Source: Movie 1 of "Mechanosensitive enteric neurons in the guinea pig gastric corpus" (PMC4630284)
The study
The authors dissect longitudinal muscle-myenteric plexus preparations from the guinea pig gastric corpus, apply mechanical stimuli to single ganglia (volume injection, von Frey hair or stretch) and record neuronal activity by fast voltage-sensitive dye imaging.

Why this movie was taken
It is an example of the volume injection experiment. Krebs solution is injected by a 400 ms pressure pulse through a glass pipette inserted into a fibre tract where it enters the ganglion. The greyscale image is Di-8-ANEPPS fluorescence in one ganglion; the dye sits in cell membranes, so outlines of individual neurons can be seen, and its relative fluorescence change follows membrane potential. CCD camera, 40x objective, recording at 1 kHz. Red and green arrowheads mark two neurons; the traces of the same colours below are their signals, and a running bar over them shows elapsed time. A blue arrow appears in some frames; its meaning is not stated, possibly the injection. Slow motion; original length 1.71 s. No scale bar.

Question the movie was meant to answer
What happens to the shape of the ganglion and to the electrical activity of the two marked neurons when volume is injected?

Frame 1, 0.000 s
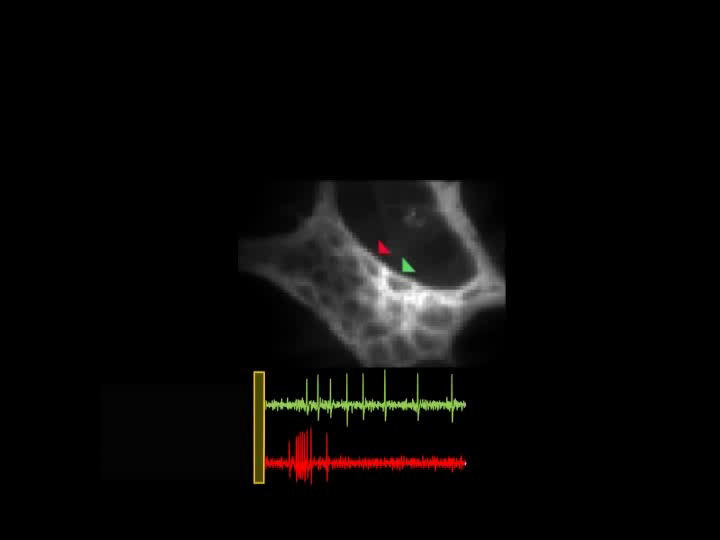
This is one ganglion of the myenteric plexus, the neural network between the stomach's muscle layers that controls motility. Di-8-ANEPPS stains membranes, so neuronal cell bodies appear as dark, rounded profiles outlined by stained membrane, packed together with glia and neuropil. Fibre tracts leave the ganglion's corners, carrying axons to neighbouring ganglia around an open gap in the plexus. The two marked neurons lie close together along the edge facing that gap.

In the living stomach, muscle contraction and filling squeeze and stretch these ganglia. Other work shows that many enteric neurons respond directly to such deformation, probably through mechanosensitive channels in their membranes. Injecting Krebs solution into a tract should push on the ganglion from within, testing whether deformation makes these neurons fire.

The ganglion is still at its starting shape, and the time bar stands at the beginning, over flat baselines in both neurons, so neither is firing yet. The traces are drawn in full, so they already show what is coming: one neuron fires a short, dense burst and soon falls silent, while its neighbour starts later and keeps firing single spikes at lengthening intervals. Whether these spikes follow the deformation has to be judged against the coming frames.

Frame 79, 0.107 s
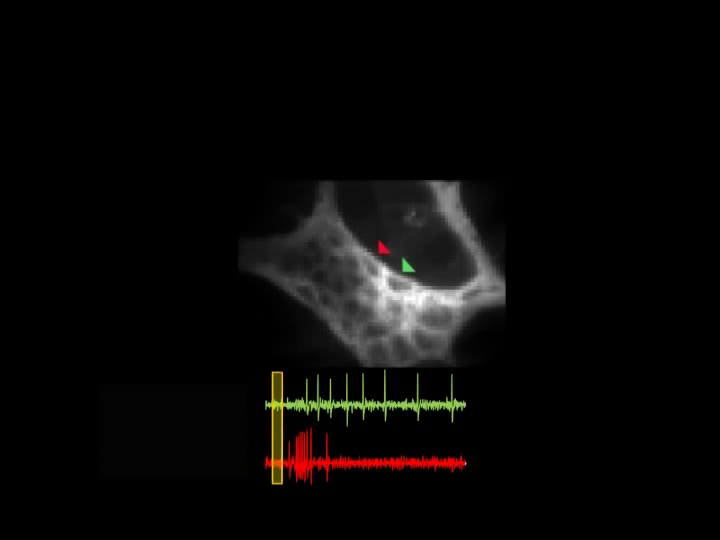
The ganglion is still at rest: its outline, its fibre tracts and the packed cell bodies have not moved, so no volume has visibly entered it yet. Both marked neurons are silent too, as the time bar has crossed only flat baseline and stops just short of the first spike of the burst-firing neuron. The small ripple in both traces is probably recording noise rather than synaptic input, though a weak subthreshold potential could hide in it.

This quiet stretch is the control for what follows. The pipette should already be in the tract, so its mere presence is not making either neuron fire at this point. Any mechanosensitive channels they carry are presumably not open enough to bring the membrane to threshold. The window is short, however, about as long as the shortest gaps between the second neuron's later spikes, so it cannot rule out slow spontaneous firing.

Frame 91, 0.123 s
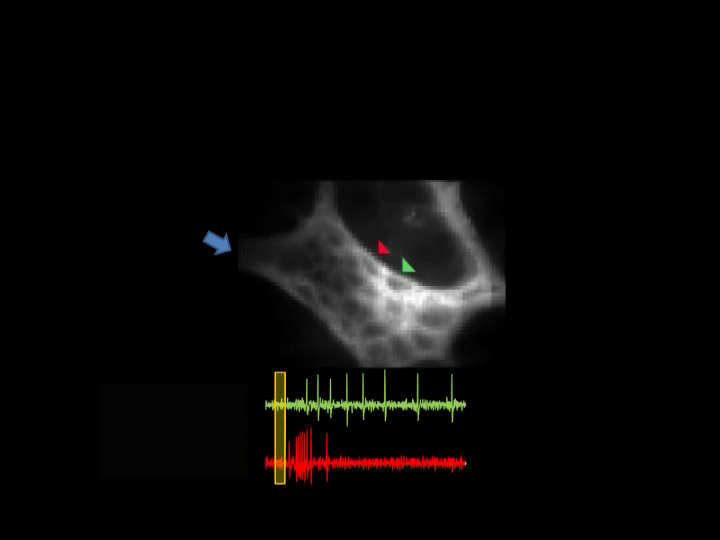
The injection has probably just begun, but the neurons are not yet responding. The arrow appears at 0.111 s and points along the tract into the ganglion's tapered end, as expected if it marks the Krebs pulse. The tissue stays put for about 10 ms, and then the whole picture changes at once.

This change is not a local effect of fluid in the injected tract. The far tract gains a second, displaced margin and the far half of the ganglion brightens as much as the injected tract dims, because a displaced later picture now shows through the starting one. The display therefore mixes two states, which blurs both the timing and the place of any real movement. The softened cell outlines come from the same overlap, so no entry of fluid can be read from them.

Both marked neurons are still silent, so pulse onset does not trigger an immediate spike. If the bar's centre marks the present, the burst-firing neuron's first spike lies roughly 80 ms ahead and its neighbour's over 200 ms ahead. That leaves time for strain to reach them, though synaptic relay remains possible.

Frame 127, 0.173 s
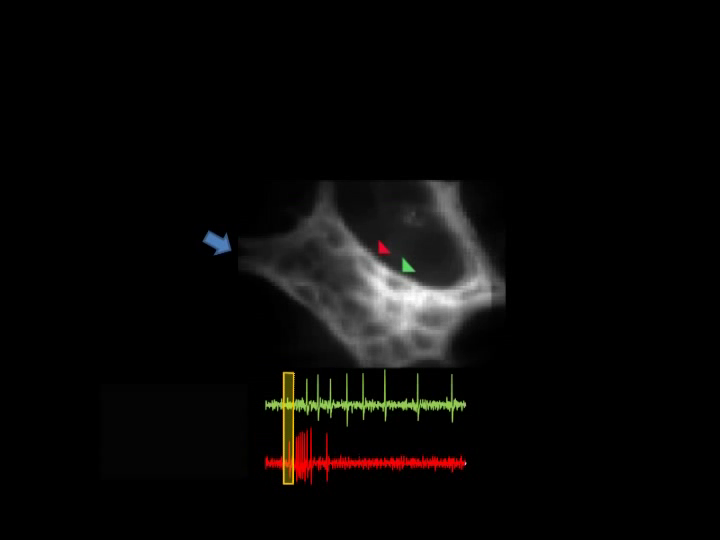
A disturbance is now spreading into the ganglion from the injected tract, and it is just reaching the burst-firing neuron. Brightening, with shifted cell outlines, appears in the tract at about 0.14 s, advances through the injected half as a curved front, and arrives at this neuron at about 0.17 s. It stays within the ganglion: the uninjected far tract and the gap show no such front. Krebs solution pushing between cells, or tissue lifting ahead of it, would spread this way from the pipette. The display is still mixing an early and a later picture, however, so the front could owe something to how the movie was assembled.

The far half of the ganglion has not yet been reached. Strain, if this front reports it, is therefore uneven, and the burst-firing neuron meets it before its neighbour, which lies farther along the edge of the gap.

The centre of the time bar is just arriving at the burst-firing neuron's first spike, but no voltage signal has yet flared over either cell. If strain opens mechanosensitive channels, this neuron should now be approaching threshold. A fast synaptic input could also bring it there.

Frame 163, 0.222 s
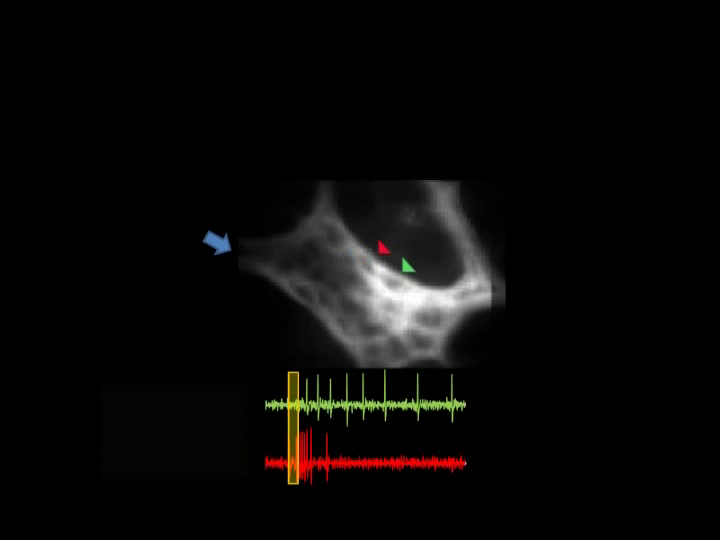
The burst-firing neuron now fires its first spike, just after the spreading disturbance reaches it. The overlay, apparently a map of the dye's voltage signal, flickers weakly over this cell at about 0.18 s and flares strongly at 0.197 s, then fades within a few milliseconds, as a brief action potential would. The trace shows one spike here, so the weak flicker may be its start or a small depolarization. The strong flare follows the front's arrival by about 25 ms, which fits strain bringing the cell to threshold, though timing alone cannot exclude a fast synaptic input.

The front moves on along the edge of the gap and reaches the neighbouring neuron at about 0.21 s, yet this cell stays silent. It is therefore not simply waiting to be deformed: it may be less sensitive, less strained, or need longer strain.

The dense burst is only now meeting the bar's leading edge. One early spike before sustained firing would fit a mechanosensitive current still building. The ganglion's far half has barely been reached by the front. The whole picture also steps abruptly near 0.22 s, uninjected tract included, so that jump should not be read as a sudden deformation.

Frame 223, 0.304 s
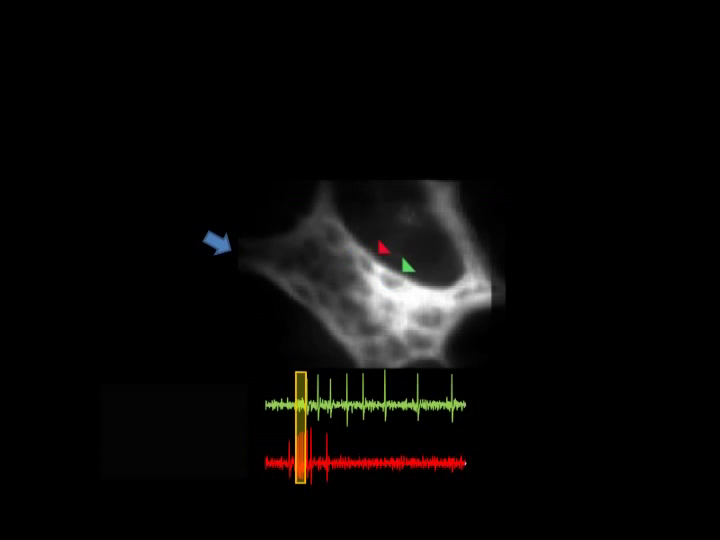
The burst-firing neuron has moved from its isolated spike into its dense burst, which now lies under the time bar. Its burst spikes are about 17 ms apart, or roughly 60 per second, so its depolarization is now strong enough to re-trigger it as soon as it recovers. The voltage signal flares over this cell alone at 0.234 and 0.284 s, with weaker flickers between. The first flare comes some 20 ms before the burst by the bar's centre and may be its first spike if the bar is slightly offset.

The adjacent neuron is still silent, with its first spike just at the bar's leading edge, although the spreading disturbance passed it about 0.1 s ago. Neighbours in one ganglion therefore differ in sensitivity, local strain or synaptic input.

The front crosses the far half at about 0.25 s and nears the end of the ganglion by 0.29 s, some 0.15 s after it appeared in the injected tract. The burst thus runs while the disturbance fills the ganglion. If the 400 ms pulse began when the arrow appeared, it is still running. The tract's dimming and the shifting outlines are harder to read, because the display is still fading from one picture into another.

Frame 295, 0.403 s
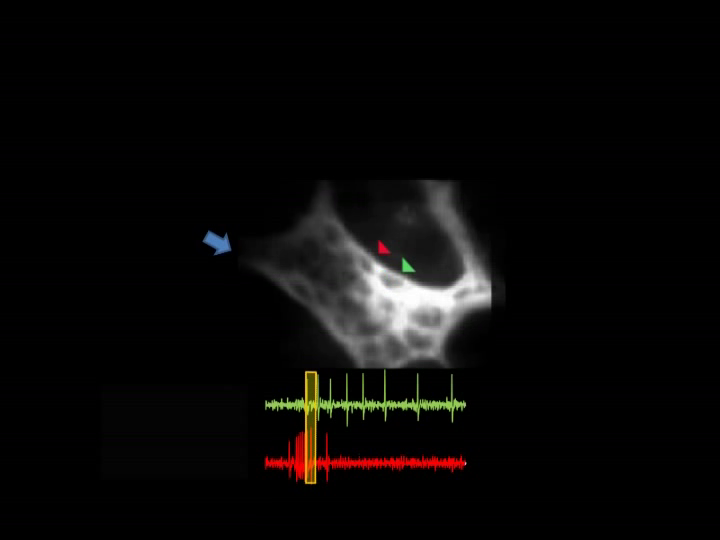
The second marked neuron has now joined in, firing its first spike about 0.36 s into the recording, roughly a quarter of a second after the arrow appeared. The voltage signal flares over its cell body beside the gap just as the bar's centre meets the spike, and nothing flares over its neighbour then. That neighbour's burst, which produced one more flare at 0.317 s, is winding down, with the last gaps stretching from about 17 ms to over 30 ms. By the bar, a 400 ms pulse starting with the arrow would not yet have ended. This slowing therefore suggests adaptation, through channel inactivation, a calcium-activated potassium current or local relaxation of strain, rather than loss of the stimulus.

The newcomer's spike falls close to one late burst spike. The earlier burst spikes left no matching spikes in its trace, which argues against optical spillover or one-to-one synaptic drive, though summed synaptic input remains possible. The spreading disturbance passed this cell about 0.15 s before it fired, so it may need more or longer strain.

The disturbance has now crossed the whole ganglion. The remaining slow change, dimmer at the injected end and sharper in the far half, is mostly the earlier picture fading out, so it does not show that deformation continues.

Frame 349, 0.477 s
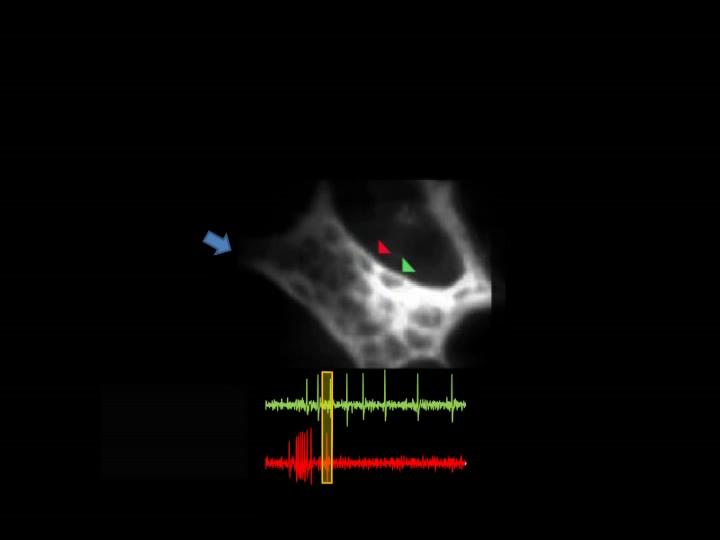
The two neurons are now trading places: the burst-firing neuron is almost finished, while its neighbour settles into slower, repeated firing. After its burst the first neuron stays silent for about 135 ms, then fires a single spike, and its voltage signal flares as the bar's centre arrives. It had stayed near threshold but could no longer fire repeatedly, which fits adaptation. Its trace shows no later spikes. A 400 ms pulse beginning with the arrow should be ending at about this time, so the lone spike could belong to the last of the stimulus or to its end.

The second neuron fired its second spike about 95 ms after its first, during its neighbour's pause. This weakens the idea that the neighbour drives it, although another, unmarked cell could. A slowly inactivating mechanosensitive current is a plausible source.

The injected end still dims slightly while the late picture fades in over the early one, so no new movement can be claimed. The bar advanced about 140 ms here against 74 ms by the labels, so latencies measured from the arrow are approximate.

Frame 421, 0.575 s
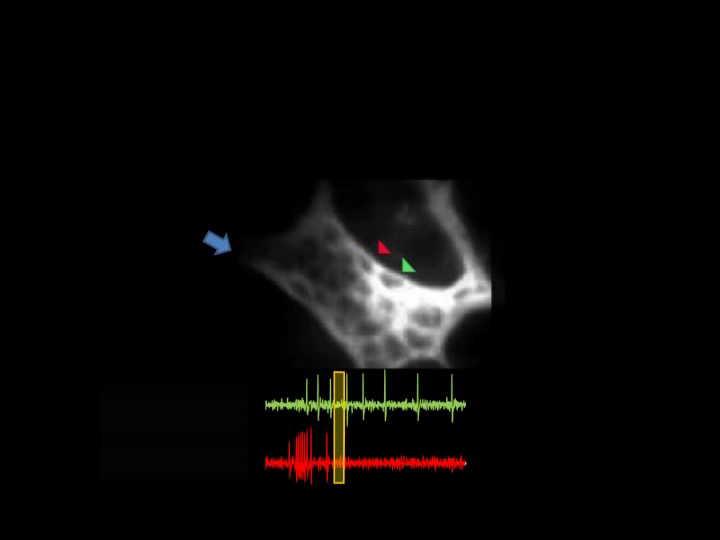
The second neuron now carries the activity alone: it fires its third spike, about 110 ms after its second, and then both marked cells are quiet. The voltage signal flares over its cell body at about 0.50 s as the bar's centre passes the spike, and nothing flares over its neighbour. Its first two intervals, roughly 95 and 110 ms, point to a rate near 10 per second that is beginning to slow, as a small sustained inward current with mild adaptation would produce. The burst-firing neuron stays silent after its last single spike, which came some 35 ms before this one. That pairing happened only once, so it says little about a synaptic link.

The arrow has now been on for about 460 ms, longer than the 400 ms pulse, so it does not follow the pulse and the injection may already be over. Whether the ganglion has begun to spring back cannot be told: the display is still fading into a fixed later picture, and the slight dimming at the injected end belongs to that fade. Retained fluid could keep this neuron strained, though slow recovery of its own excitability is also possible.

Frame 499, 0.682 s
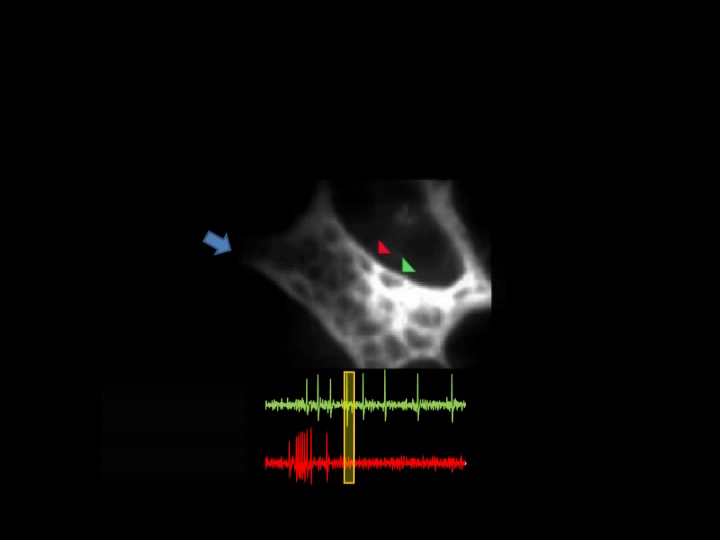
The second neuron keeps firing but is slowing: its fourth spike comes at about 0.66 s, with a voltage flare confined to its cell body, roughly 140 ms after the third, where the two earlier gaps were about 95 and 110 ms. That is closer to 7 spikes per second, so the rate near 10 was only brief. A slowly declining inward current or a building potassium current would lengthen the gaps this way, and so would gradual relaxation of strain. The burst-firing neuron stays silent, so this spike needs no immediately preceding spike from it.

If the 400 ms pulse began with the arrow, it should have ended by now, so this firing probably outlasts the injection itself. Retained deformation may still drive this neuron. Persistent synaptic input could do the same, although slow synaptic potentials, the obvious candidate, have not been recorded in neurons of the guinea pig gastric corpus (PMC12163214). The displayed ganglion has almost finished fading into its late picture, so it gives no reliable sign of recoil or of its absence.

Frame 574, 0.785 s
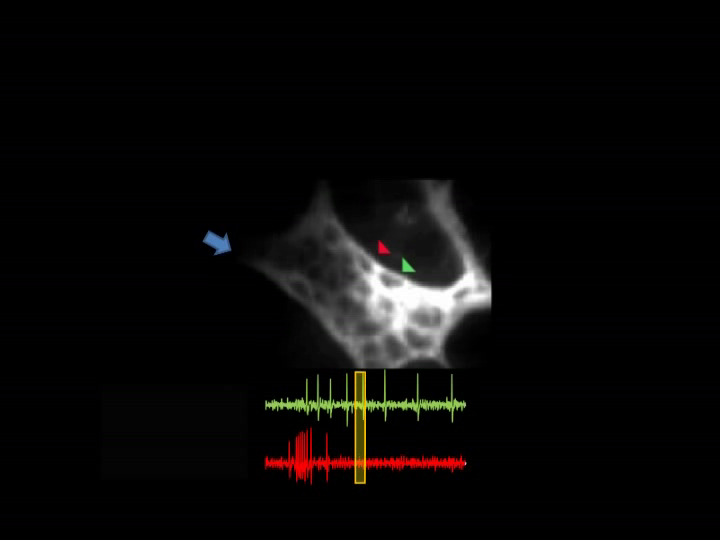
Both marked neurons are in a silent stretch. The second neuron is between its fourth and fifth spikes, and the fifth now lies under the time bar's leading half, about 25 ms ahead of its centre. That gap will be about 140 ms, the same as the one before, so its slowing has paused rather than continuing smoothly. A small residual inward current that recharges the membrane after each spike would explain such regular firing, while a lasting synaptic depolarization remains an alternative. The burst-firing neuron stays at baseline, in keeping with complete adaptation.

The arrow has now been on for about 660 ms, far beyond a 400 ms pulse, so it probably marks the injection site and cannot tell us when the pulse ended. The ganglion has settled into its late picture, after a last slight dimming of the injected tract as the earlier one fades out. The late picture shows a displaced ganglion, so strain may remain on the second neuron, but a fade cannot show whether fluid is draining.

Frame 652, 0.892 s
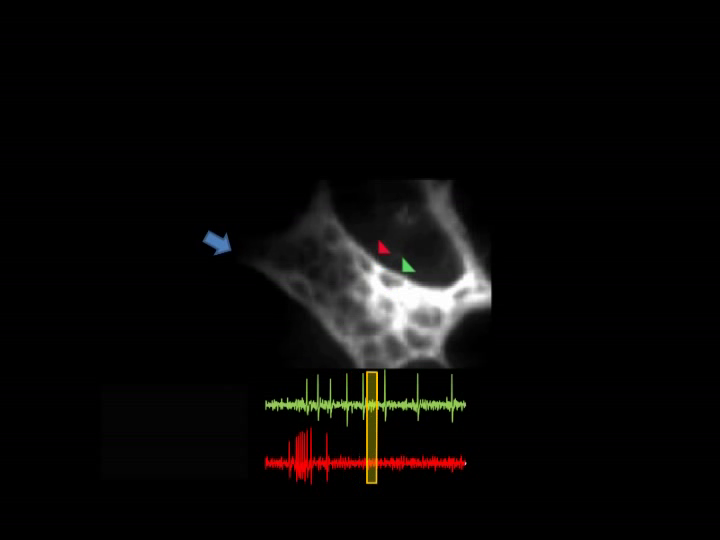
The second neuron fires its fifth spike, at about 0.81 s by the bar's centre, then goes quiet again as its slow discharge continues. The interval was close to 140 ms, as predicted, but the sixth spike lies just ahead of the bar and will come about 185 ms after the fifth. The pause in slowing was therefore temporary. A drive that is fading, so that the membrane takes longer to recharge to threshold each time, would produce this. A potassium current that builds with each spike could do the same.

The trace between spikes stays at its baseline noise, with no clear synaptic potentials, but small or slow depolarizations could be lost there. The burst-firing neuron has now been silent for almost 400 ms, so the two cells adapt at very different rates.

The picture of the ganglion is completely unchanged, in brightness as well as shape, so it may be a held image rather than live tissue. It therefore cannot tell adaptation within the neuron from gradual relaxation of strain around it.

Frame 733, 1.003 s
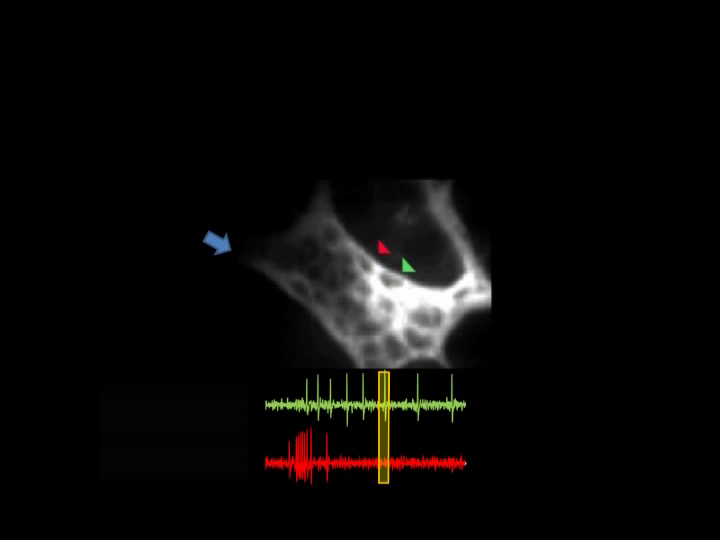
The second neuron is approaching its sixth spike, about 185 ms after the fifth, so it now fires at roughly half its early rate of 10 per second. The bar's centre has almost arrived at this spike after crossing only flat baseline. No voltage flare shows over the cell yet, so the action potential itself has probably not quite occurred.

The spikes so far have not become smaller on the trace. The neuron is therefore taking longer to reach threshold, but each action potential still develops fully. This argues against injury or depolarization block and fits a fading inward current or a growing potassium current. The downswing after each spike could be an afterhyperpolarization that delays the next one, but signal filtering could produce the same shape.

The burst-firing neuron remains silent. The picture of the ganglion still does not change at all, so whether strain is relaxing as the firing slows cannot be judged.

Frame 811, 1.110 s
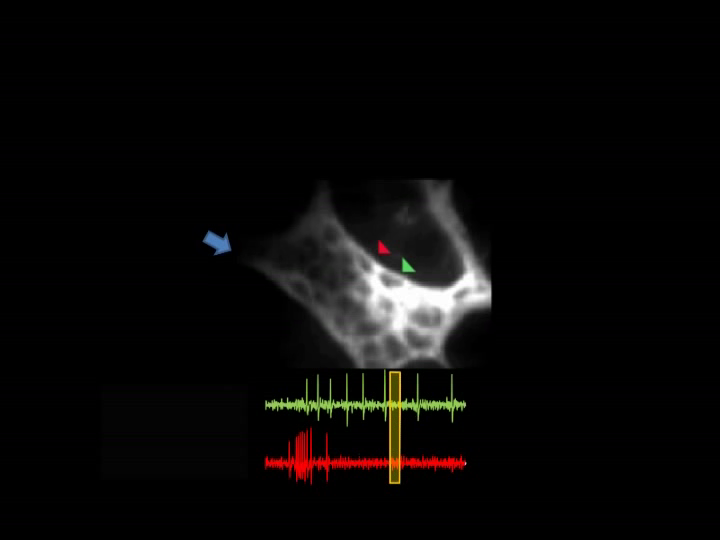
The second neuron fires its sixth action potential, at about 1.02 s, and then returns to rest. The voltage signal flares over its cell body beside the gap just as the bar's centre meets the spike, and is gone within a few milliseconds, as expected for an action potential. The flare stays on this cell and the burst-firing neuron's trace remains flat, so the spike neither comes from that neighbour nor visibly recruits it.

The neuron has since crossed only baseline, and its seventh spike lies about 190 ms ahead of the bar's centre. That gap will be about 280 ms, against 185 ms before, so the slowing is steepening. A drive decaying close to threshold would do this, since small losses of inward current then lengthen the interval greatly.

The unchanging picture of the ganglion cannot show whether strain is falling at the same time.

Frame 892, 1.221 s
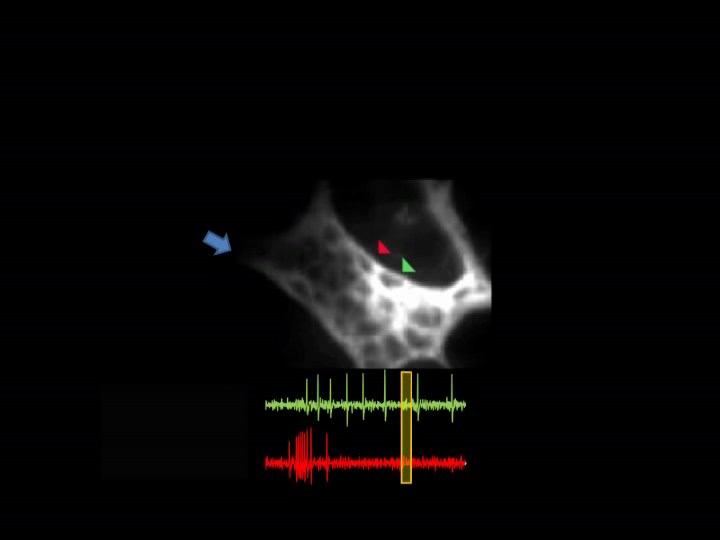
The second neuron stays silent through this interval, still recovering between its sixth and seventh spikes. About 180 ms have passed since the sixth, already as long as its previous interval, and the next spike lies roughly 95 ms ahead of the bar's centre. Its membrane is presumably drifting back toward threshold on a weak inward current, but the trace shows no ramp above the noise. The dye follows fast changes well, and a small slow depolarization could easily be missed.

My last note called the slowing steepening, but the trace shows the eighth spike about 290 ms after the seventh, close to the 280 ms gap now under way. The discharge therefore seems to level off near 3 to 4 spikes per second, as a small persistent drive would allow, though two intervals are few.

The burst-firing neuron remains silent. The picture of the ganglion is unchanged, which says nothing about remaining strain if it is a held image.

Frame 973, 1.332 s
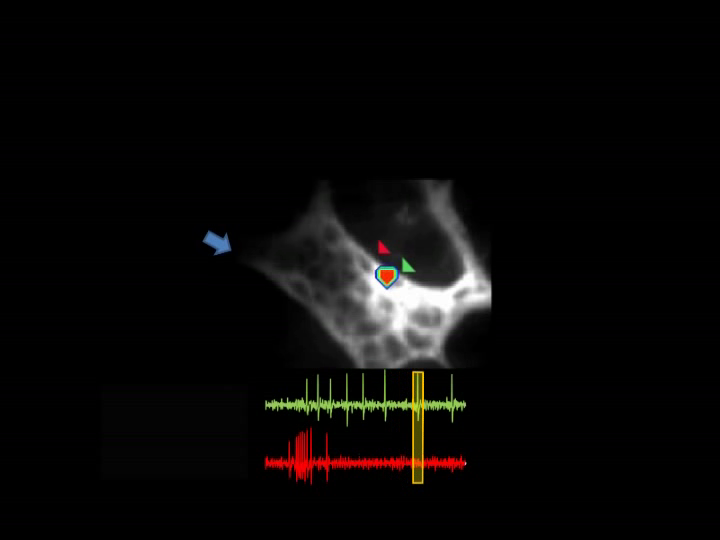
The second neuron fires its seventh action potential, about 280 ms after the sixth. The voltage signal flares over its cell body just as the bar's centre reaches the spike, with none in the preceding frames. The burst-firing neuron's trace stays flat and no other part of the ganglion flares, so there is no sign that this spike is passed on to its neighbour.

The spike is about as tall as most earlier ones, which suggests, without proving it, that the neuron's sodium channels have recovered well and that only the drive towards threshold is weak. Its trace shows a slight bump some tens of milliseconds before the spike. This could be a subthreshold depolarization, mechanosensitive or synaptic, but it barely exceeds the noise.

If the pulse began with the arrow, it ended roughly 0.8 s ago. Either a small retained strain or a slowly decaying excitability could sustain this firing, and the unchanging picture of the ganglion cannot separate them.

